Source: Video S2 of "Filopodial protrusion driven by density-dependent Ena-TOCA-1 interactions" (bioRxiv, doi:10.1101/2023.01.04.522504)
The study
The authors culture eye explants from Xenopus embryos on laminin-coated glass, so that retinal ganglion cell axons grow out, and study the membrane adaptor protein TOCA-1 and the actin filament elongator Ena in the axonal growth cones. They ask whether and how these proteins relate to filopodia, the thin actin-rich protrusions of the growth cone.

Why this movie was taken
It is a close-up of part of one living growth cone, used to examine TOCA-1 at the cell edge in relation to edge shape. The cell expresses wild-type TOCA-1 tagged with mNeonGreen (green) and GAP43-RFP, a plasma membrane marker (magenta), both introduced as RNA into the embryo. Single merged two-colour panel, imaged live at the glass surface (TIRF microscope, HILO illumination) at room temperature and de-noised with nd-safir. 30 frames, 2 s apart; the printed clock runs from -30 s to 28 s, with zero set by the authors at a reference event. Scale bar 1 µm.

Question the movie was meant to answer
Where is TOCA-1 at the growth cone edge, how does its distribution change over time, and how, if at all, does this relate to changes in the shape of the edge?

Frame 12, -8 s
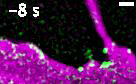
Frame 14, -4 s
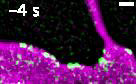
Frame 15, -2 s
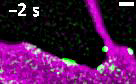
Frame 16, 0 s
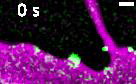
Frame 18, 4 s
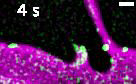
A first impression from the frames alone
Two TOCA-1 pools approach each other along the edge, merge, and the only clear filopodium starts at the merger site. Seen: at -8 s one pool lies on the shoulder and another at the foot of a pointed bump. The bare edge between them shrinks over 4 s, a single patch forms by -2 s, and it compacts into a protruding knob at 0 s. Bright clusters that stay isolated (neck bud, bay corner, far slope) do not make a finger. Inference: the amount or density of TOCA-1 gathered at one site may have to pass a threshold before actin assembly is focused into a bundle. One event at 2 s intervals cannot exclude loss on one side with recruitment on the other, or membrane advance compacting the clusters.

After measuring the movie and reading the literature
Two TOCA-1 clusters join before a filopodium starts
In one event, two clusters of the membrane protein TOCA-1 close up along the cell edge until a single patch is left, which swells into a knob and becomes a filopodium; the authors already print this very event and propose that a dense enough cluster switches on filopodium growth.

The claim that one cluster's molecules enter the other fails its only available test here, and a threshold in TOCA-1 amount is not visible. What is seen is the sequence: in the one new filopodium of this movie, two clusters close up along the edge, one patch is left, and the filopodium starts there.

Six seconds before the start, one cluster sits on the sloping shoulder of the margin and another about 2.4 µm further along. Over two seconds the left one smears towards the right one and the bare edge between them shrinks from about 1.7 to 0.5 µm. At -2 s there is one patch, at 0 s a knob, and by 4 to 10 s a finger.

At -4 s each cluster holds about 17 thousand units of signal. Simple addition would give 33 thousand, but the patch at -2 s holds 19 thousand, with 4 thousand left on the slope. Ten thousand more appear as the knob rises. The shortfall persists at other thresholds. Clipped pixels, 10 to 44% of each cluster, could hide part of it. The membrane marker is not brighter in the patch or knob than in the margin at the same depth (0.87 to 0.95), so the later rise is not piled membrane.

One event in Video S1 looks the same. Three puncta become two, then one, then a knob and a filopodium. Its signal drops from 160 to 101 units at the first join, is roughly kept at the second (112), then jumps to 178. Partial coalescence plus fresh recruitment fits both events; loss on one side with recruitment on the other is not excluded.

Amount alone does not mark the site. Clusters at the bay corner, left shoulder and neck reach 19 to 27 thousand units without making a separate finger. Automated counts find other joins, but the tracker misses the key event, so I claim no rate. In the SH3 mutant movie, filopodia form without bright edge puncta in the stretch viewed. Whether TOCA-1 density triggers actin bundling is untested here: there is no actin or Ena label.

None of this is new. Figure 2B of the preprint is this event, with arrows on the same clusters, and the text reports coalescence of two or three puncta in 15 of 26 new filopodia and proposes the density switch. The journal version gives 14 of 26. Figures S1 and S2 add nothing on this point. Fusion of two myosin X puncta before a filopodium was also published earlier. What remains is a modest check: whether joins conserve signal, and how many lead nowhere.

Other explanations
1) Loss of the left pool with separate recruitment at the right. For: the left pool smears and most of its signal is missing from the patch at -2 s; the main rise comes at 0 s; S1 also loses signal when three puncta become two. Against: the left pool spreads towards the patch, clipping hides signal, and the last S1 join keeps its sum at two of three thresholds (1.10, 1.11; 1.29 at the highest). About 0.3.
2) Edge advance or curvature piling up membrane. For: the margin moves and the knob is wide. Against: GAP43 ratio 0.87-0.95 in patch and knob; GAP43 is partly clipped and depth effects are not fully excluded. About 0.05.
3) Denoising or display joining spots. Against: the same sequence in Video S1, which by the Methods was background-subtracted and not denoised. Under 0.05.

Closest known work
PMC11006392 (opened in passages), the published version: same movie (Movie 2, Fig. 1G), 14 of 26 filopodia, same density switch; nothing is left as new. PMC5651867 (opened in passages): two myosin X puncta move laterally, fuse, and a filopodium starts; different protein. Cheng and Mullins 2020 (lamellipodin-VASP clusters) is known only as cited by the source; not found in searches and not opened.

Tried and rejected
Threshold from cluster signal: ranges overlap and pixels are clipped. Proof of transfer by conservation: fails here at -2 s, mixed in Video S1; my first reading of S1 as conserved covered only the last join. Rate of unproductive joins: the tracker misses the key event at every setting. Membrane piling: not supported. Bleaching, drift, repeated frames: not the cause.

